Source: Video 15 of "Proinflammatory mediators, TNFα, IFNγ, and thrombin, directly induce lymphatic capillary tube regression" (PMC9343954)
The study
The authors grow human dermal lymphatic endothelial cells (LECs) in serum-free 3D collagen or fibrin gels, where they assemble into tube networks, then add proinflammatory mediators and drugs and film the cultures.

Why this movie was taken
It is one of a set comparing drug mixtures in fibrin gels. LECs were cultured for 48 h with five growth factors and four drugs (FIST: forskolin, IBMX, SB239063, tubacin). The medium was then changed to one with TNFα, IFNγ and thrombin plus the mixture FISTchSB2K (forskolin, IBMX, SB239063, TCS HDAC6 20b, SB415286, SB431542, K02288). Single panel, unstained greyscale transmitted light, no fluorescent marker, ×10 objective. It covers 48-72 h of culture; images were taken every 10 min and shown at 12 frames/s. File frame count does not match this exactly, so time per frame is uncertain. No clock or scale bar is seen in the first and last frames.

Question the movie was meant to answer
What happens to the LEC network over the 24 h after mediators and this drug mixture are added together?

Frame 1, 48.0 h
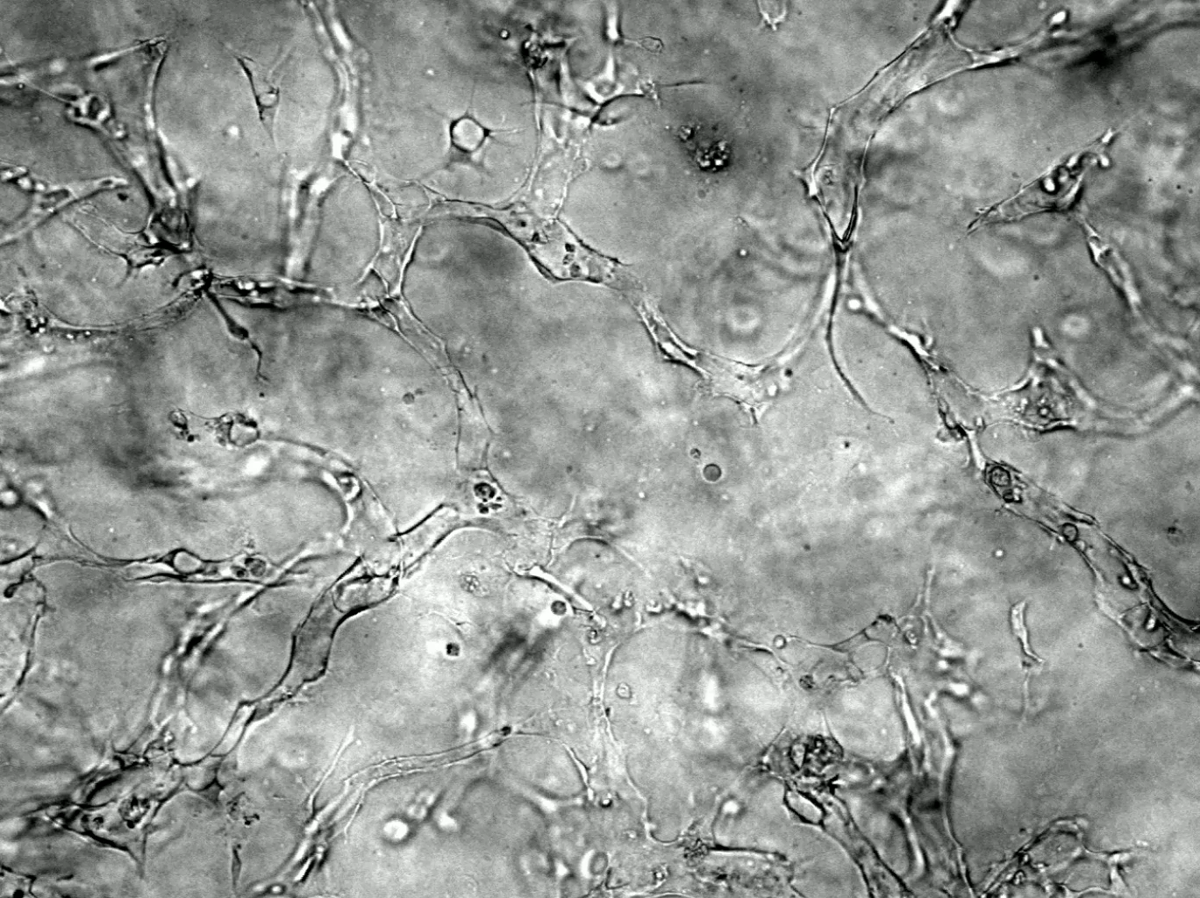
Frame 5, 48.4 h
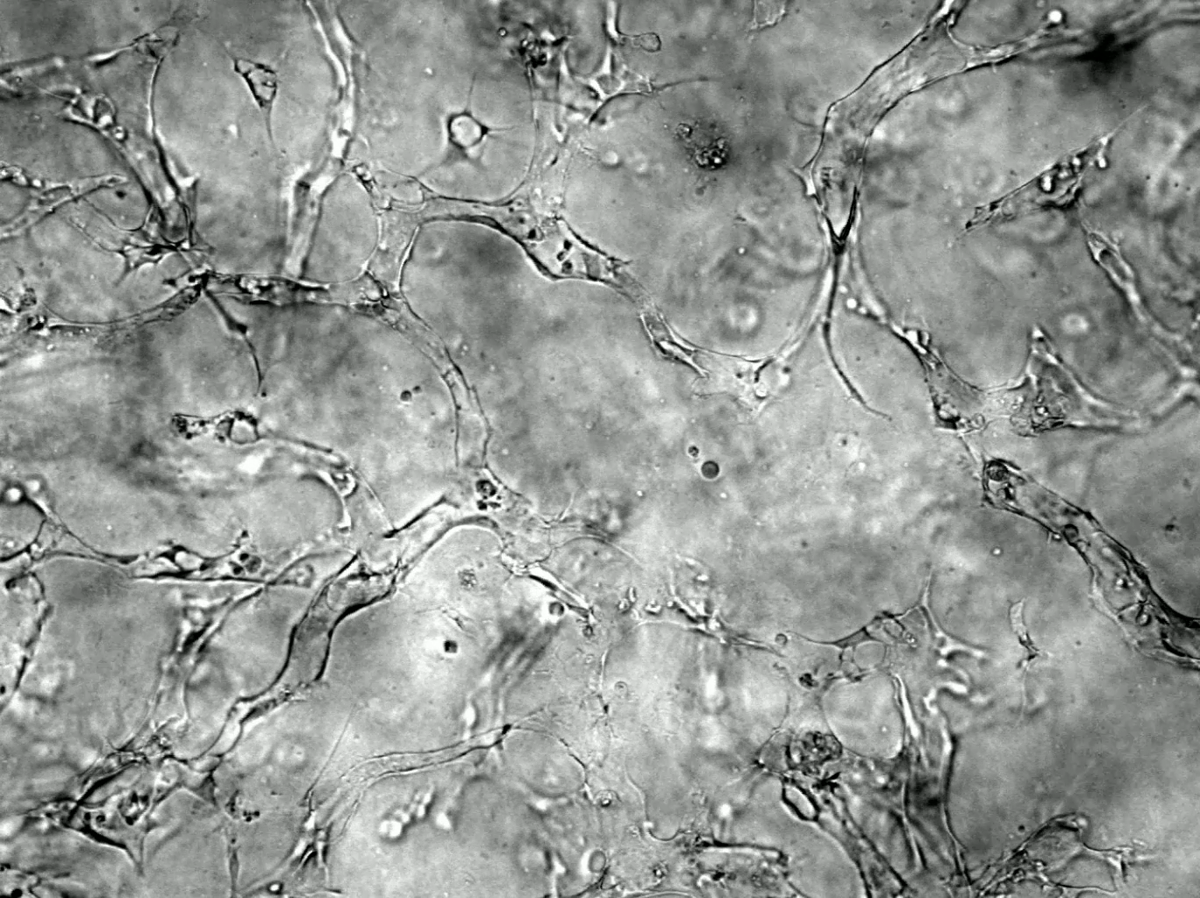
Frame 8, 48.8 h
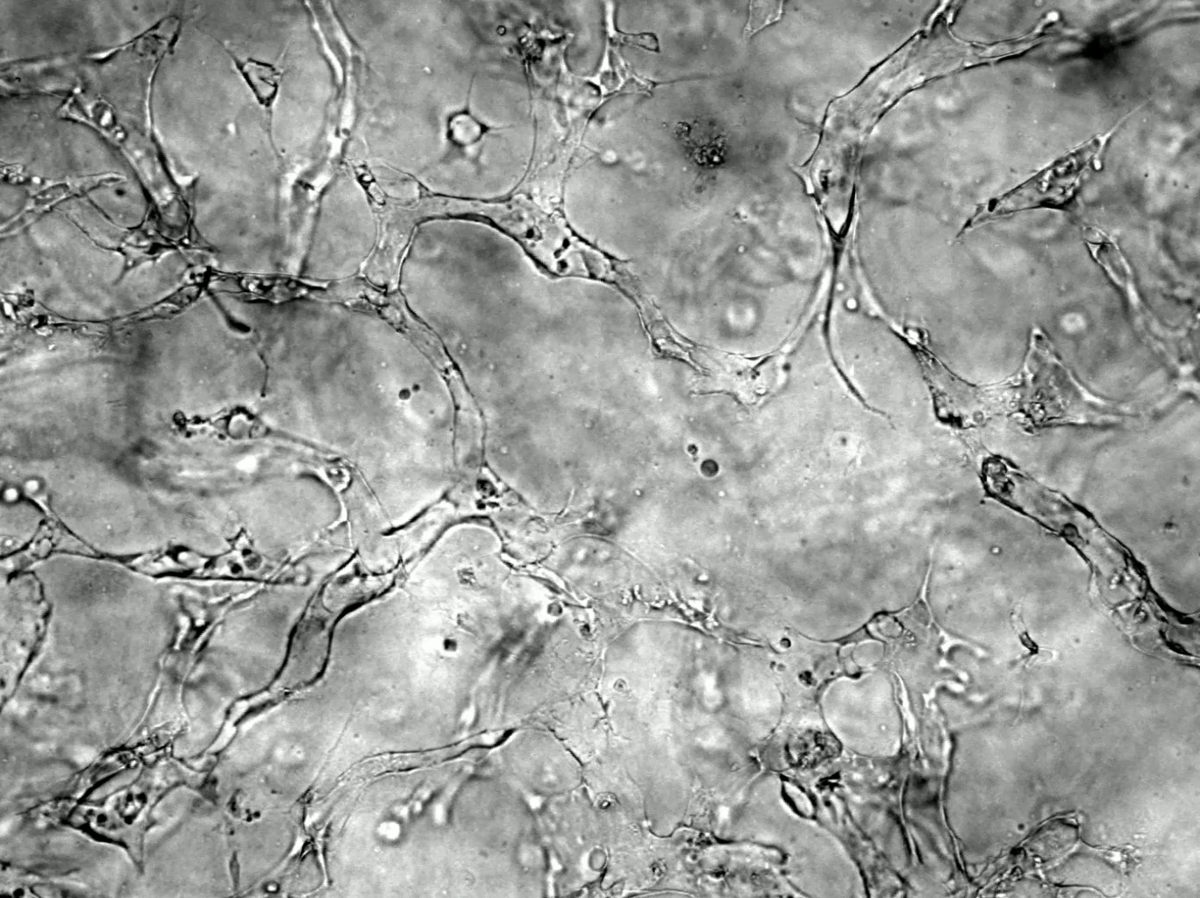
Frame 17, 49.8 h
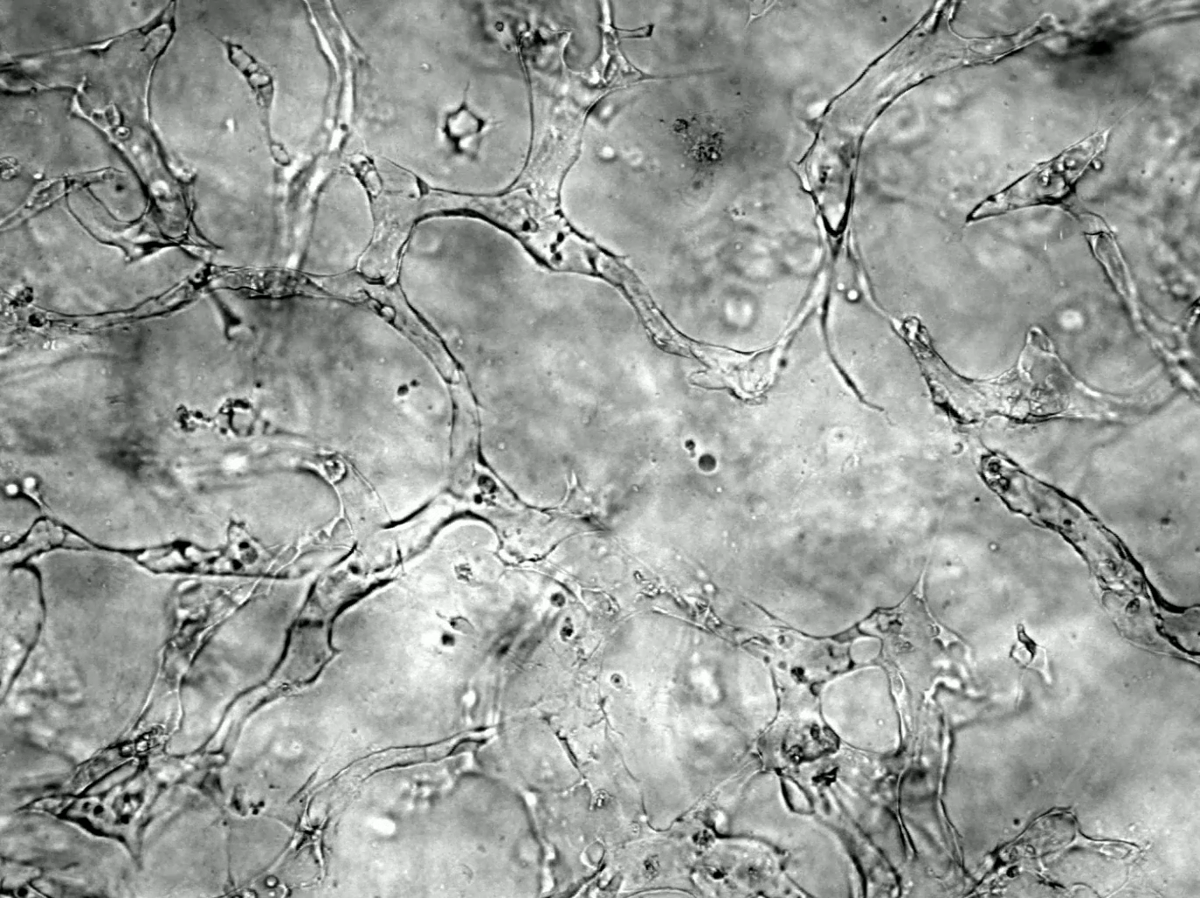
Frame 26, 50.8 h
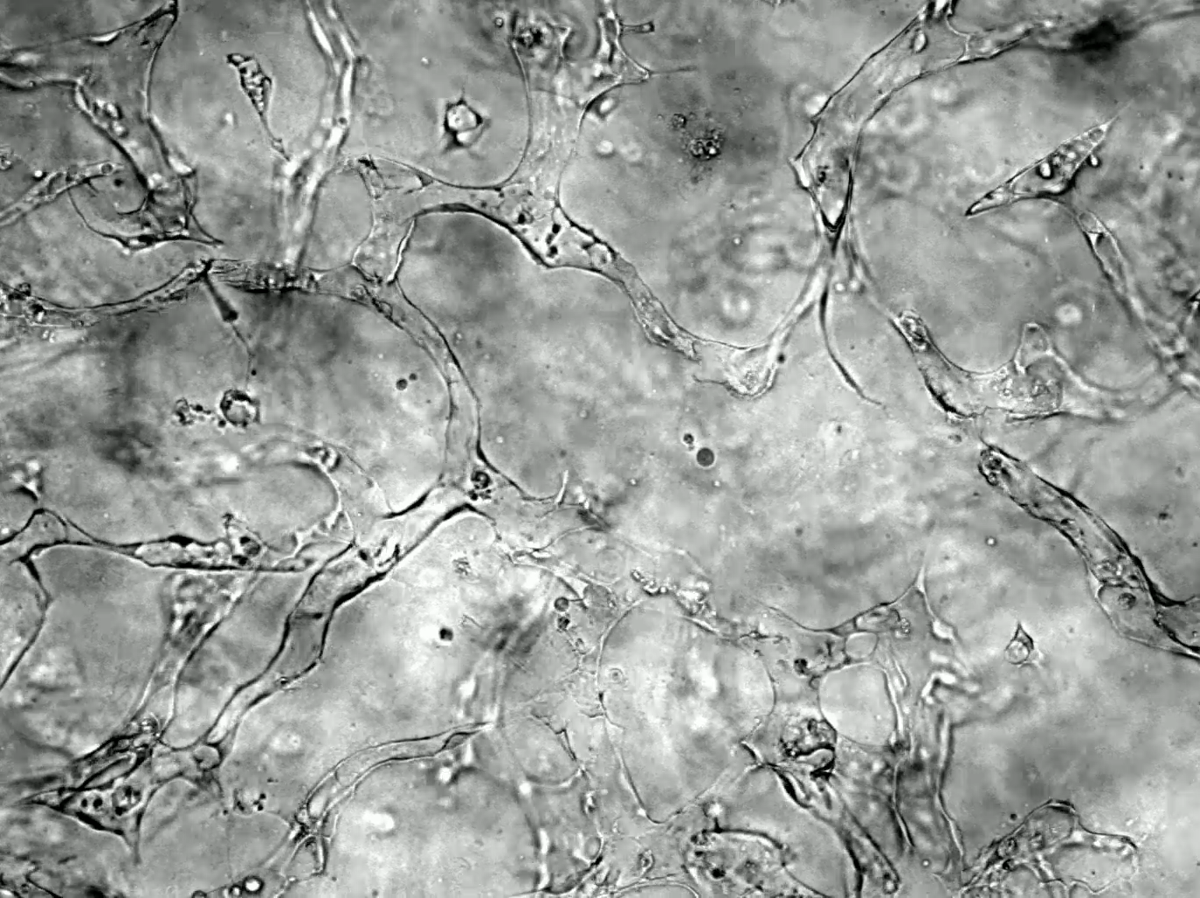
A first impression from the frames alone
Tubes part and are rebuilt at the same sites. Three links that thin or part are later continuous in nearly the same places: the right-hand tube by about 59.7 h, the left-hand junction by about 59.3 h, and the upper-right link after about 69.1 h (beyond this frame range). Network survival may therefore depend partly on repair, guided by a remaining thread or a track in the fibrin, as well as resistance to damage. The background asks whether networks persist and does not predict local memory of a broken link. Some gaps may have held unseen tethers or deeper connections.

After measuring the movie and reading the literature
Thinned lymphatic tubes refill along leftover threads
In these lymphatic tube cultures a link that has thinned can thicken again in nearly the same place, in one link of four tested along a thread that stayed detectable throughout, but none of the three "breaks" reported in this movie was shown to be a true break.

What would decide this is missing: focal stacks, a membrane label, removal of the residual thread, and a count of every break. Whether links truly parted, whether a thread guides repair, and whether repair helps the network survive are therefore untested.

Lymphatic endothelial cells in these gels keep moving, so a link may fatten, thin to a thread and fatten again. Of the three links named, two thin and later thicken in nearly the same place; none was shown to part and none was proved intact.

The focal plane changes abruptly between frames 31 and 32. The right-hand tube looks parted before that jump and repaired after it. Hair-thin lines are visible in the gap, but a matched-line test cannot tell them from gel in any of seven early frames; five of seven later frames pass. The step falls at the focus jump, but the hand-set endpoints also moved there, so focus is a suspect rather than a proven cause. At constant focus, material then leaves the tip and forms a wall by frames 120-140. The left-hand junction keeps its main wall; a side arm narrows and refills across the jump. The upper-right link carries a fine thread by eye, although only 2 of 12 frames pass the test; its thickening between frames 186 and 216 is measured.

The clearest case is in Video 14. One link thins to a thread, detected in 11 of 11 frames, while the tube retracts and then advances along it, re-widens, and later narrows again. That supports a remaining thread, in a link that stayed connected. Video 10 speaks against a general rule: without mediators, one link went undetected at frames 30 and 36, rejoined, and parted again, once bridged by a passing cell. So true parting and rejoining probably occurs, and, from that one link, needs neither the mediators nor the added drugs. Video 9 did not rebuild a lost tube; Video 11 fell apart. Refilling or rejoining was thus seen in 2 of 4 movies, and along a detectable thread in 1 of 4.

The source paper measures end-point lumen area and draws resistance to regression; the parts read do not describe links re-forming. The nearest known result is fast recovery of partially regressed corneal blood vessels, unlike abandoned sleeves. What is left as new is one lymphatic, flow-free example over hours.

Verdict: thinning and refilling in place is seen; breaking, guidance and a role in survival are not shown.

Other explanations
Probabilities are exclusive for the main movie and sum to 1 with the best explanation.
1. True parting, then chance rejoining by ordinary network movement (about 0.15). For: Video 10 parts and rejoins without mediators, once through a passing cell body; early right-hand gap not distinguishable from gel. Against: faint lines by eye.
2. True severing and rebuilding along a cell-free fibrin track (about 0.1). For: same-place refilling. Against: no track can be identified without label; Video 10 rejoining and the Video 9 loss give no sign of one.
3. Focus change alone (about 0.15; most likely for the left side arm). For: sharpness drop at frame 32. Against: thickening at constant focus, right 61-140 and upper right 186-216.
4. Drug- or mediator-specific repair programme (about 0.05). Against: rejoining in Video 10 without mediators or added drugs (one link). For: none measured.

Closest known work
Nearest, PMC6863948 (opened): after angiogenesis inhibition in cornea, thin partially regressed persistent vessels recover quickly, while fully regressed empty sleeves are not reused. Same: a residual thin structure recovers in place. Differs: blood vessels in vivo with flow, days. It cites Mancuso and colleagues for sleeve reuse in tumours. Left as new: one clear lymphatic, flow-free example over hours (Video 14).
PMC4401640 (opened): regression as anastomosis in reverse with migrating cells in a metastable plexus. Differs: blood vessels; rejoining of the same link was not in the passages read.
PMC8484481 (opened): collagen fibres guide capillary regrowth in zebrafish fin. Differs: amputation, collagen, blood vessels.
PMC12058511 (opened): lymphatic endothelial overlaps remodel continuously. Differs: within-wall contacts.
PMC10350186 (abstract only): collecting lymphatics reconnect after fibrin implantation. Differs: scale, in vivo.
PMC9343954: source.

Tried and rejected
A minimum-cost ridge-path test was dropped: a tube wall used as positive control at frame 61 fell below the 95th percentile of random paths, and neither threaded link stood out. A first version crashed. The texture kymograph depended on focus and drift. The matched-line test replaced it; it has hand-set endpoints, random lines that sometimes cross objects, and too little sensitivity to settle the upper-right thread or the early right-hand gap. Rejected: three independent breaks, closure at 59.3 h, and closure first at 59.7 h. My own earlier claims that the links were "mostly not broken" at 0.75 and that part of the right-hand repair is simply a change of view were narrowed.

